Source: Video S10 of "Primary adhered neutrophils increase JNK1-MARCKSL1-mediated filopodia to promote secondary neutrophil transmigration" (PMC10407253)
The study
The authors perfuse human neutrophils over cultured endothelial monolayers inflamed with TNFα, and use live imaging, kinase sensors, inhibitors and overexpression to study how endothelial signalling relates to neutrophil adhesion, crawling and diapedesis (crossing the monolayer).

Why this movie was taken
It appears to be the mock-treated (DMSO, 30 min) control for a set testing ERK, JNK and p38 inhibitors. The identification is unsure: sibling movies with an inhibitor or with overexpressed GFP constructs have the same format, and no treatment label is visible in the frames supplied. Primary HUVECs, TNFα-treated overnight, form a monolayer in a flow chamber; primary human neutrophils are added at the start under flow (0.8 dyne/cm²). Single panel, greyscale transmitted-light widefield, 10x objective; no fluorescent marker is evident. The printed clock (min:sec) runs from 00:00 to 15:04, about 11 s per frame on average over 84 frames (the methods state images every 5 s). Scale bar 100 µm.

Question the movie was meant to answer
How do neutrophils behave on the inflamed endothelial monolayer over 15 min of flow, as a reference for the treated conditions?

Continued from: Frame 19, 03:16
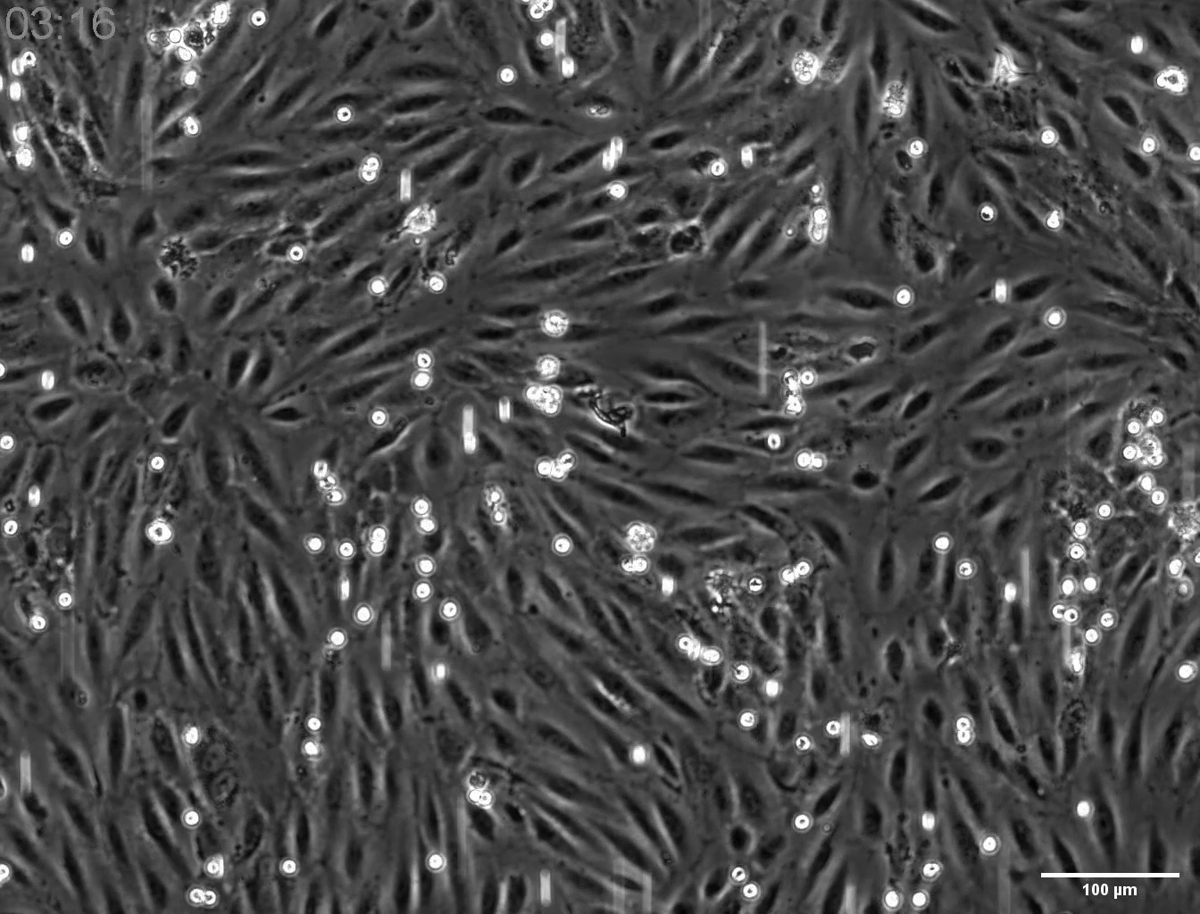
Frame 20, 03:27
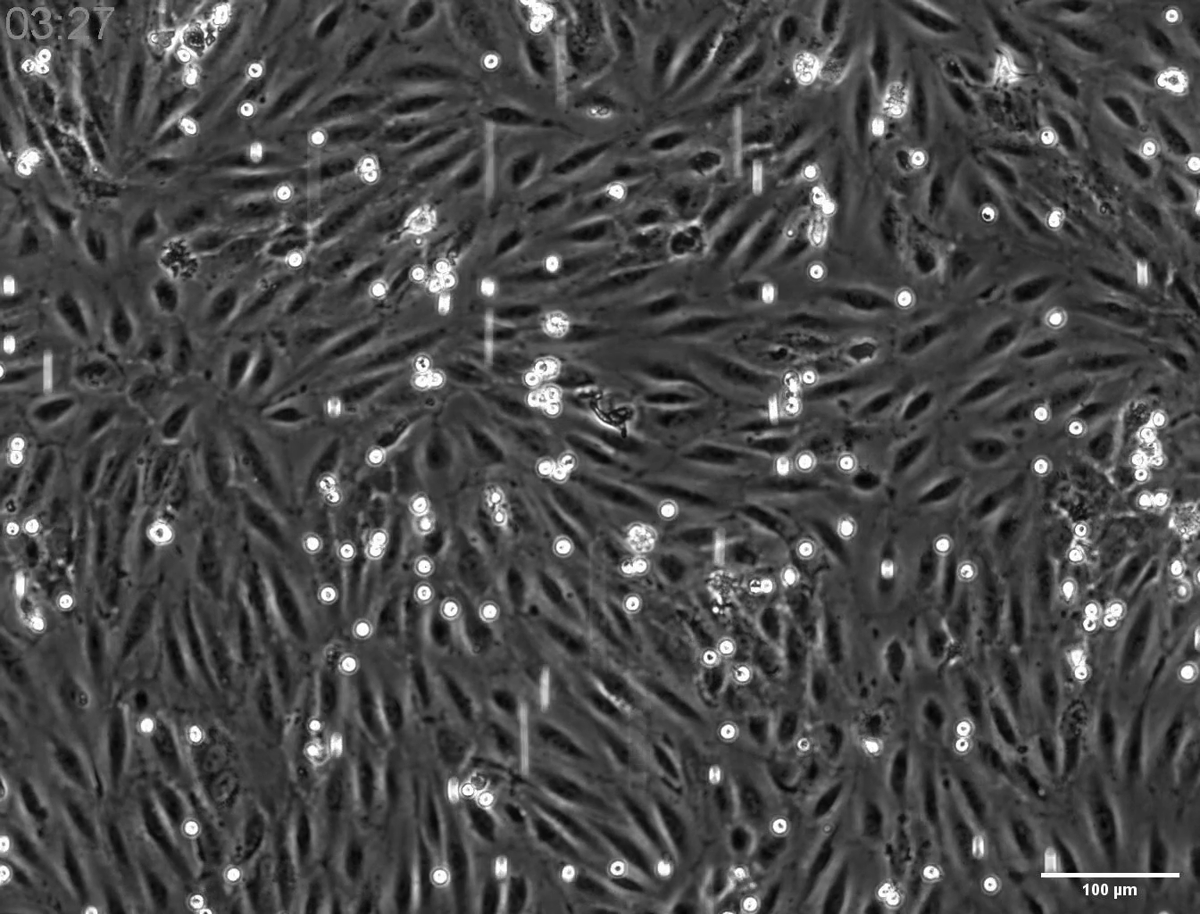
The inflamed endothelium is now holding roughly 120–130 neutrophils, only slightly more than before, as new captures nearly balance losses, and one captured cell may be starting to leave the surface. Away from the clusters, a neutrophil held in place since about 02:43 has a bright disc that shrinks from about 10 to 8 µm in these 11 s without the cell moving. Washout would remove the whole cell, so part of it may be passing below the sheet, although simple rounding up is possible. On the flank rich in remnants, a dim, irregular fringe appears beside another held cell, perhaps also a cell flattening.

The newcomers favour occupied sites. About three have gathered, mostly upstream, around one held neutrophil, a stationary pair has become a trio, and others have joined a clump. Collision with arrested cells, perhaps stabilised by L-selectin–PSGL-1 bonds, explains the upstream pile-up better than a sticky patch alone. Other groups shrink, and several single neutrophils slip about 10 µm downstream (near 1 µm/s). Many isolated cells barely move, so firm arrest, presumably through β2 integrins, does not need neighbours.

The teardrop-shaped neutrophil now looks rounder, which weakens my suggestion that it had polarised.

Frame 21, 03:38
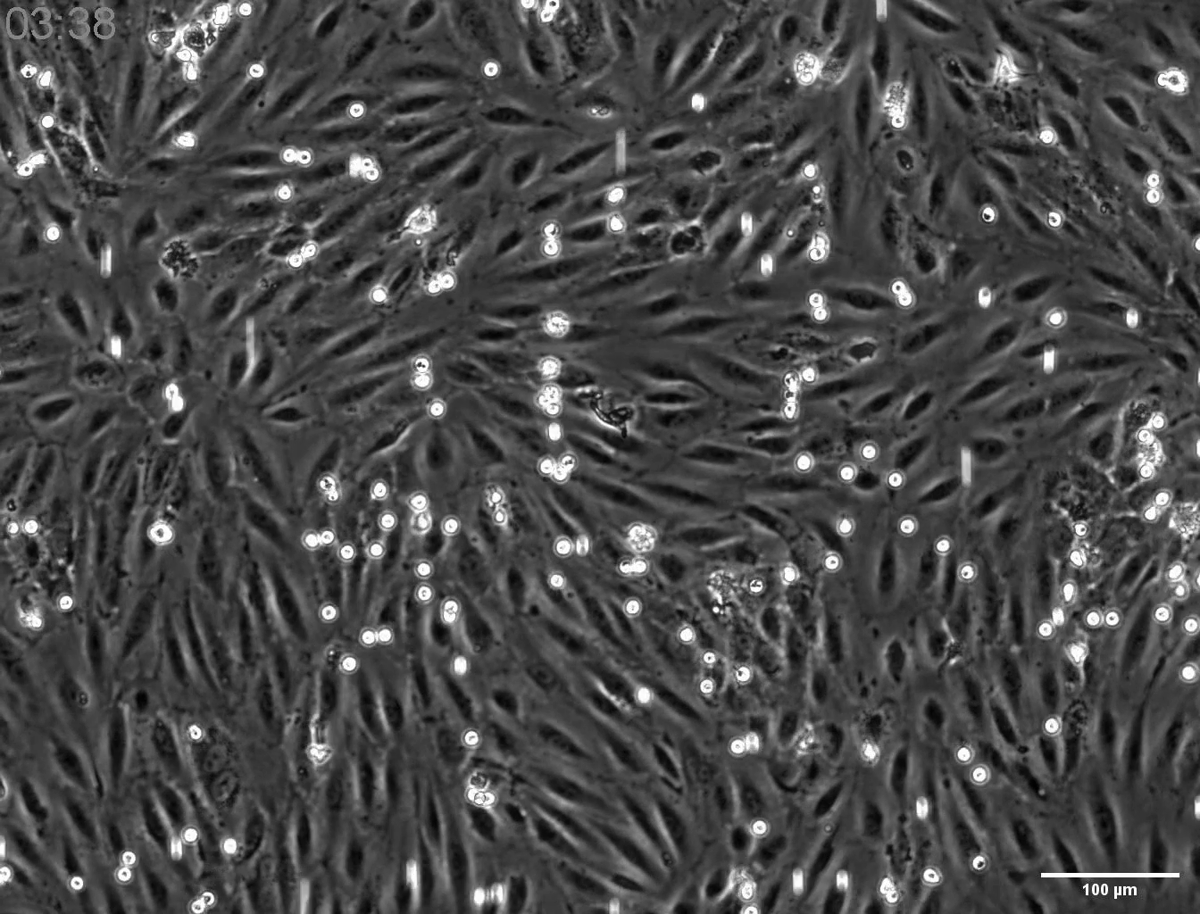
The inflamed endothelium has probably let its first neutrophil through, barely two minutes after the first arrivals. The held cell whose bright disc had shrunk is gone, and a flat, dim, lobed body about 20 µm across lies exactly in its place, with bright edges along the endothelial borders. In the same kind of assay, neutrophils are round and white above the endothelium but black and spread out beneath it (PMC10503216), so loss of the bright disc over about 22 s, with a spread cell left behind, fits diapedesis. Tight spreading on top cannot be excluded. Near a remnant-rich patch, another round neutrophil has now shrunk to about 8 µm, as the first one did.

Capture still outpaces loss, with roughly 130–140 bright cells, yet individuals keep changing places. A trio and a pair beside an endothelial remnant remain in place, presumably through β2 integrins, while a four-cell clump and a neighbouring small group each keep only two cells. A close pair appears to have shifted about 20 µm downstream together, so neighbours can roll as well as arrest. One held neutrophil gains a partner on its upstream side, again fitting collision. Another, next to a granular remnant, has a dark, irregular interior but keeps its halo, so it is probably still on top.

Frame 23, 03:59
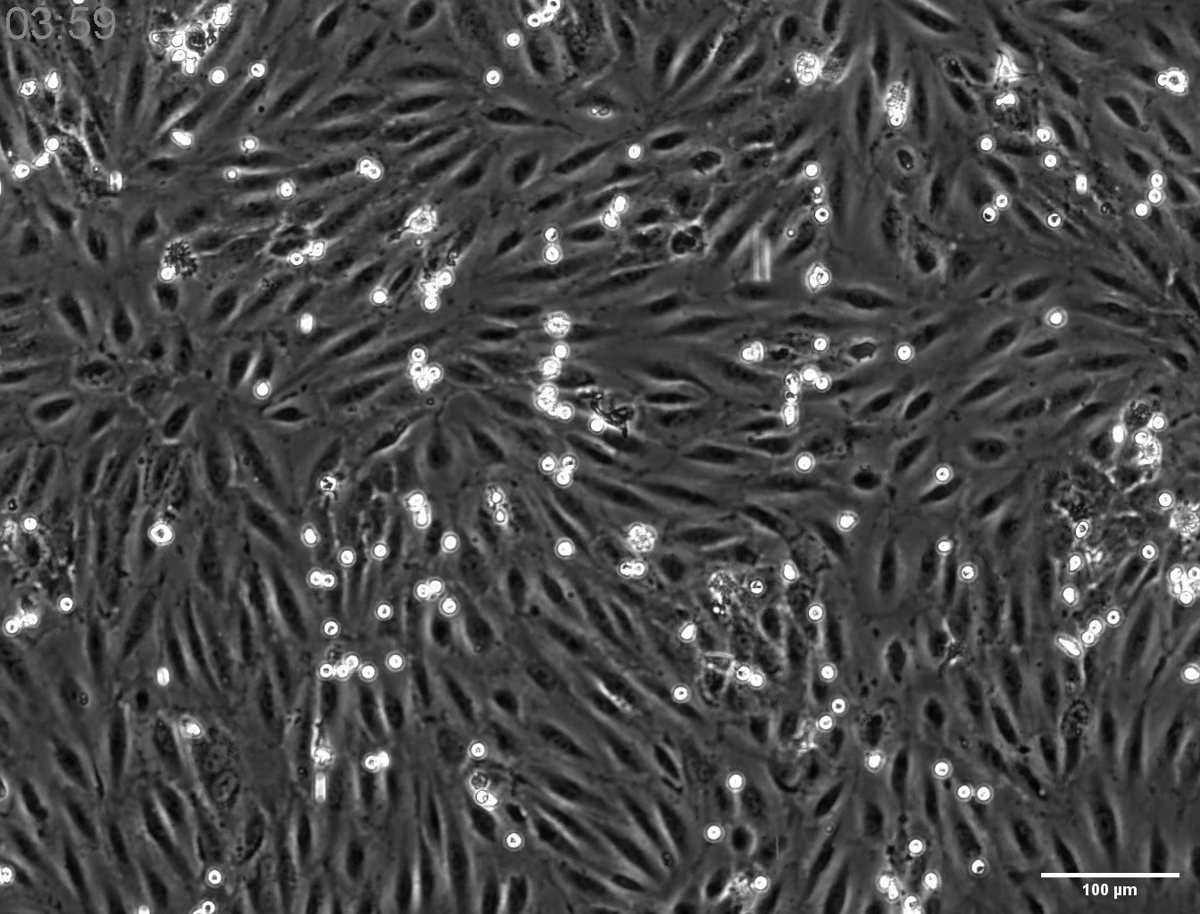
The inflamed endothelium is probably passing a second neutrophil, while bright cells stay near their peak at about 130. Near the remnant-rich patch, the neutrophil that had shrunk is gone by 03:48, and a flat, angular form about 23 µm long, rimmed brightly along endothelial borders, has taken its place and persists. The earlier flat body also stays and changes outline instead of washing away, which favours a living neutrophil beneath the sheet, though spreading on top remains possible.

On the surface, persistence separates rolling from arrest. In one loose patch, four well-spaced neutrophils barely move over 21 s, as expected of β2-integrin arrest. Among them, one cell slides about 30 µm and another about 23 µm in the first half (2–3 µm/s), then both are gone from the patch, which fits selectin rolling that never matured.

In the main cluster, two neutrophils roll toward a held cell, one at about 2 µm/s, the other slowing from about 1.4 to 1 µm/s. With others they form a short row across the flow; a stickier strip of endothelium, or cells deflected sideways, fits better than simple queuing. One cell on the remnant-rich flank is now clearly elongated obliquely to flow, so it is probably polarising, while the dark-centred neutrophil near a remnant keeps its place and halo.

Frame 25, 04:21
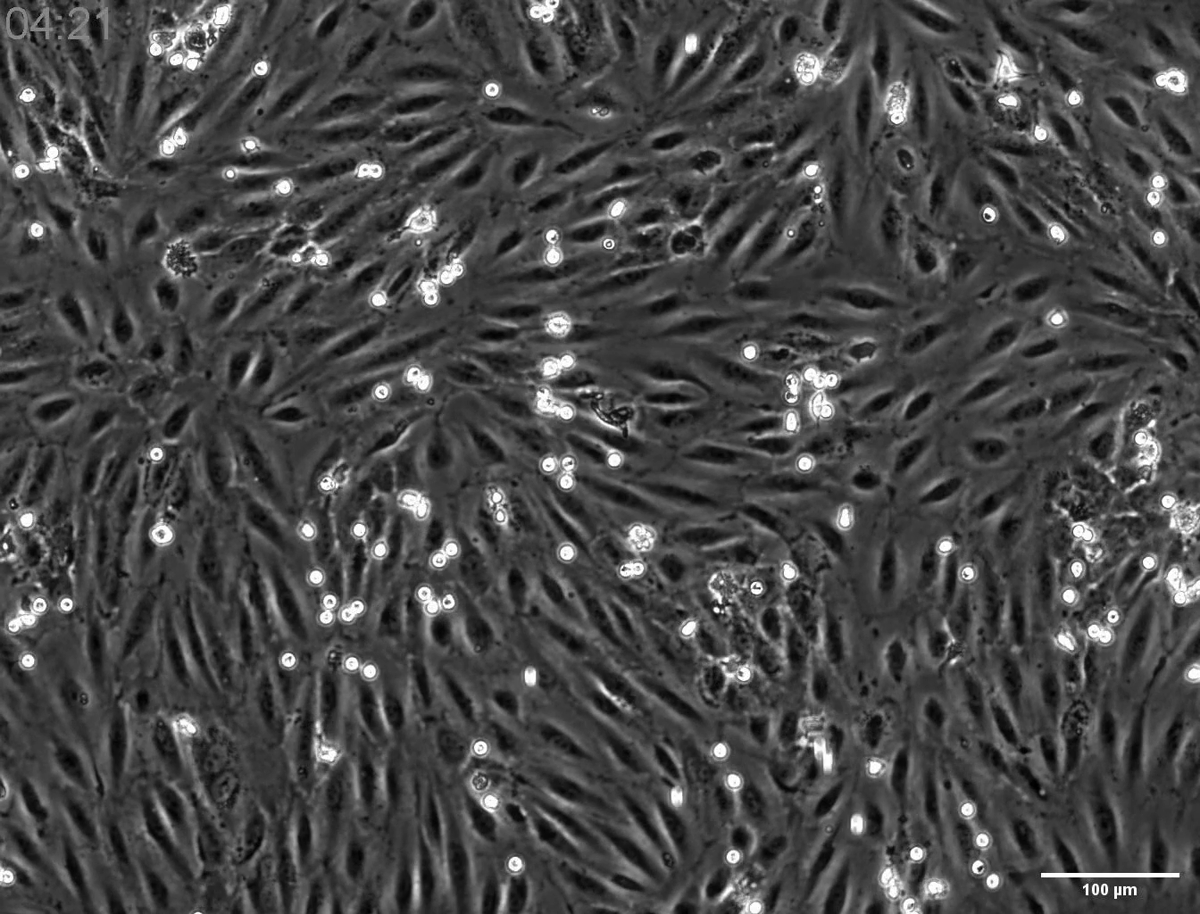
The inflamed endothelium is now losing bright neutrophils for the first time, down to roughly 110–125, as fewer weakly held cells stay and more cells probably cross. The first flat, lobed body has crept about 7 µm upstream of where its bright disc vanished; drag would push it the other way, so it is probably crawling beneath the sheet. In the main cluster, a dim, irregular form now spreads from beside a held, dark-spotted neutrophil, and the central group next to the remnants looks partly flattened.

A mobile clump about 20 µm long, larger than one neutrophil, travels about 50 µm downstream in 11 s, then about 40 µm more, reaching other held neutrophils. At about 4–5 µm/s it is probably surface-bound and tumbling, either a neutrophil aggregate or a loosened endothelial remnant carrying one. This delivers several cells at once, a route my earlier notes missed.

Elsewhere the arrested neutrophils outlast their visitors. Two well-spaced cells barely move while newcomers appear beside or near them and are gone 11 s later, and a held cell likewise gains and loses a partner. A row of about five shrinks to two. Neighbour contact alone therefore does not secure arrest, which presumably needs each cell's own β2 integrins. The dark-centred neutrophil among the remnants still keeps its place and halo.

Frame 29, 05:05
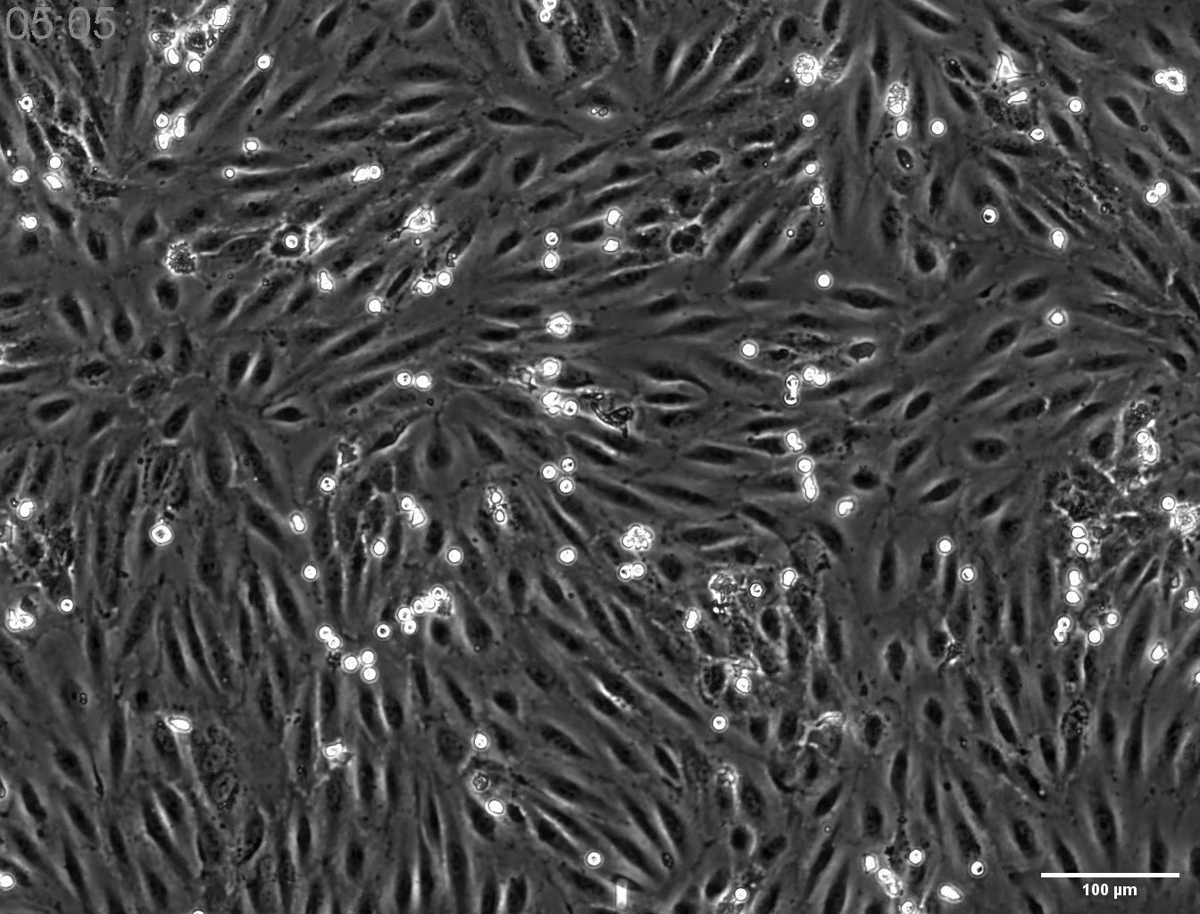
The inflamed endothelium is probably passing neutrophils at several sites at once, and the escaped cells migrate. In the central group beside the remnants, a dark, lobed body separates from bright neutrophils by 04:43 and moves about 11 µm upstream by 05:05. In the main cluster, the dim form beside a held neutrophil becomes a distinct dark, lobed cell and travels about 16 µm upstream in 44 s (0.4 µm/s). Flow cannot do that, so these fit living neutrophils crawling beneath the sheet, although tight spreading on top remains possible.

Cells still on top polarise too. Beside the central remnants, one neutrophil turns from a tilted oval to a form elongated along the flow and shifts about 5–7 µm upstream, presumably by actin-driven crawling on β2 integrins, although extension of one end could explain some of it. Elsewhere, several once-round cells look oblong or pear-shaped.

Selection continues as bright cells slip to roughly 100–115. A loose lower group falls from four neutrophils to one, whereas a held trio grows into an oblique row of about six bodies, of which one granular, dim member is probably another neutrophil flattening. Other arrested cells stay round, and no new endothelial gap is evident.

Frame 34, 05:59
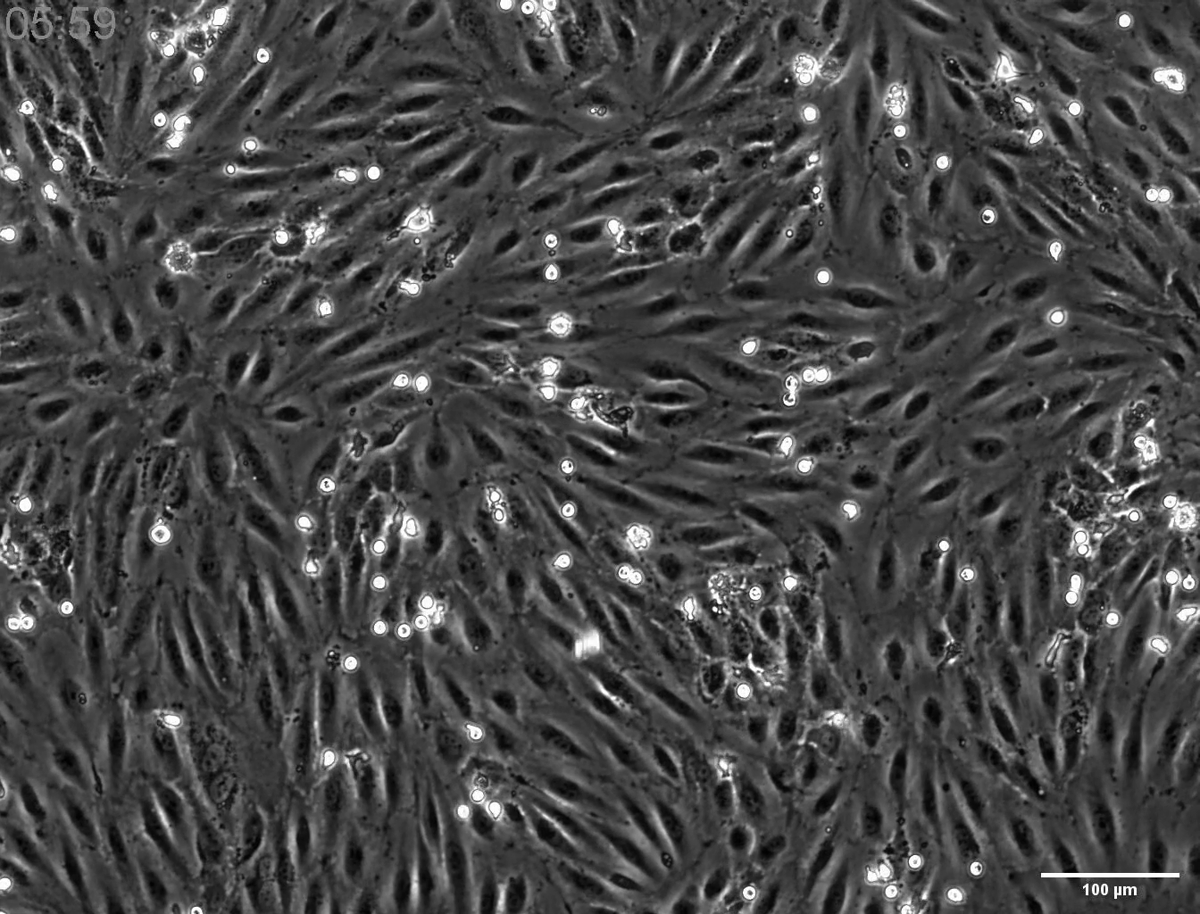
The inflamed endothelium keeps letting neutrophils through, while bright cells stay near 100. The dark body that left the central group moves a further 17 µm or so, mostly across the flow, in 54 s (0.3 µm/s), changing shape as it goes; this fits a neutrophil crawling beneath the sheet. A new case appears at the edge of a remnant-rich patch: a partly bright body loses its bright core within about 11 s but is not swept off, staying dark and lobed while it shifts several micrometres. In the main cluster a slender, dark form likewise emerges beside a bright, elongated neutrophil. Tight spreading on top could look similar, but so many moving dark cells make it a poor general explanation.

Other arrested neutrophils advance toward crawling. One moves steadily about 5 µm across the flow, and the elongated cell beside the central remnants gains another 5 µm or so upstream; drag explains neither, so actin-driven migration on β2 integrins is likelier. A member of the former trio moves about 17 µm downstream at 0.3 µm/s beside a stationary partner, but its round shape leaves very slow rolling possible.

Weak attachment still fails: a loose group of about five neutrophils drops to one within 30 s. No new gap opens in the sheet.

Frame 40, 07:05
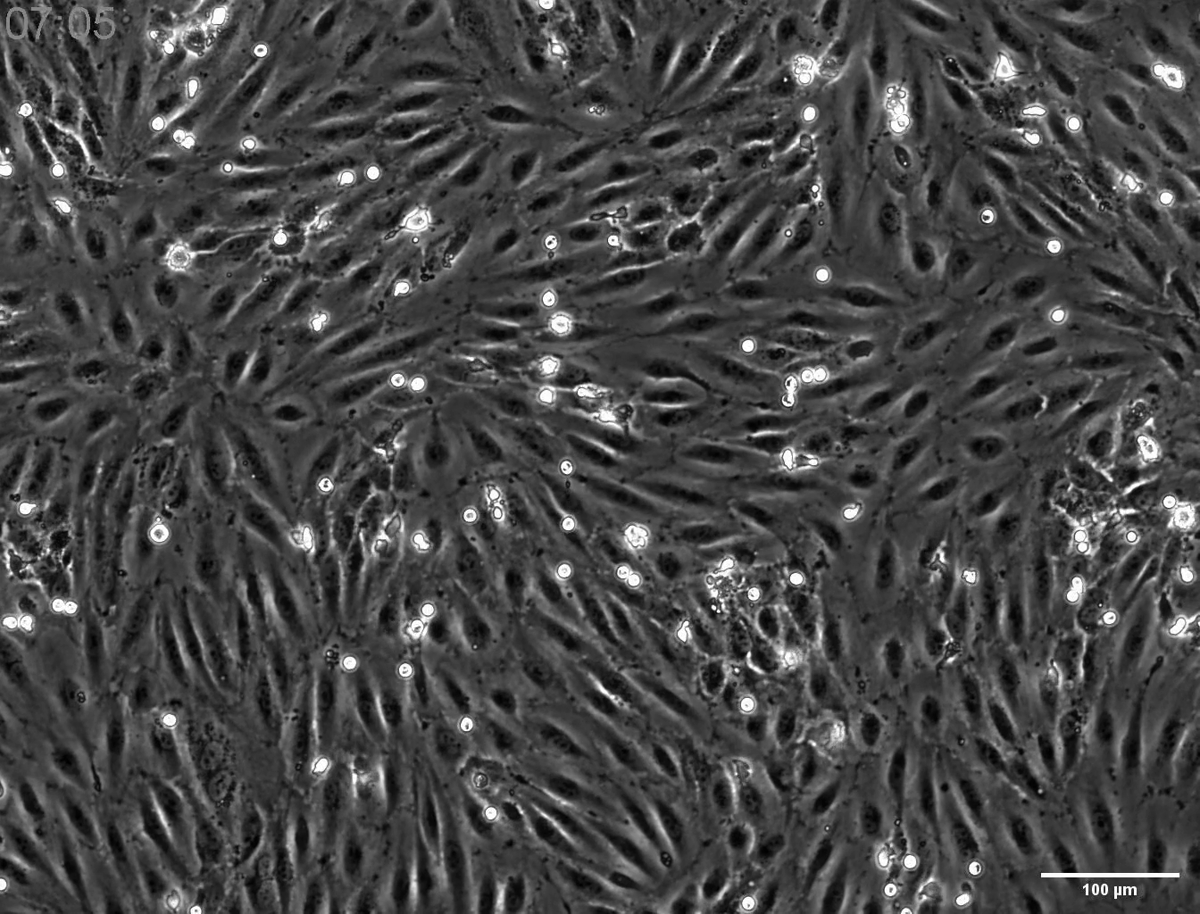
The inflamed endothelium goes on letting neutrophils through, as adhesion gives way to migration. The dark, lobed body in the main cluster has travelled about 20 µm across the flow in 66 s (0.3 µm/s), repeatedly changing shape. That motility argues against a retracting endothelial cell and favours a neutrophil beneath the sheet, although tight spreading on top would look similar. Elsewhere a small, round neutrophil becomes a dimmer, lobed body nearly in place, while a neighbour about 30 µm away stays round and bright, so each cell advances on its own schedule.

Other neutrophils probably crawl on β2 integrins: one creeps steadily about 11 µm obliquely downstream, and another goes from pear-shaped to irregular while covering about 17 µm, mostly within 20 s. A teardrop-shaped arrival moves into a granular remnant, whose granules then look looser.

Bright neutrophils fall to roughly 85–95, partly through crossing but also through washout, as two lower groups thin out. The sheet opens no obvious gaps.

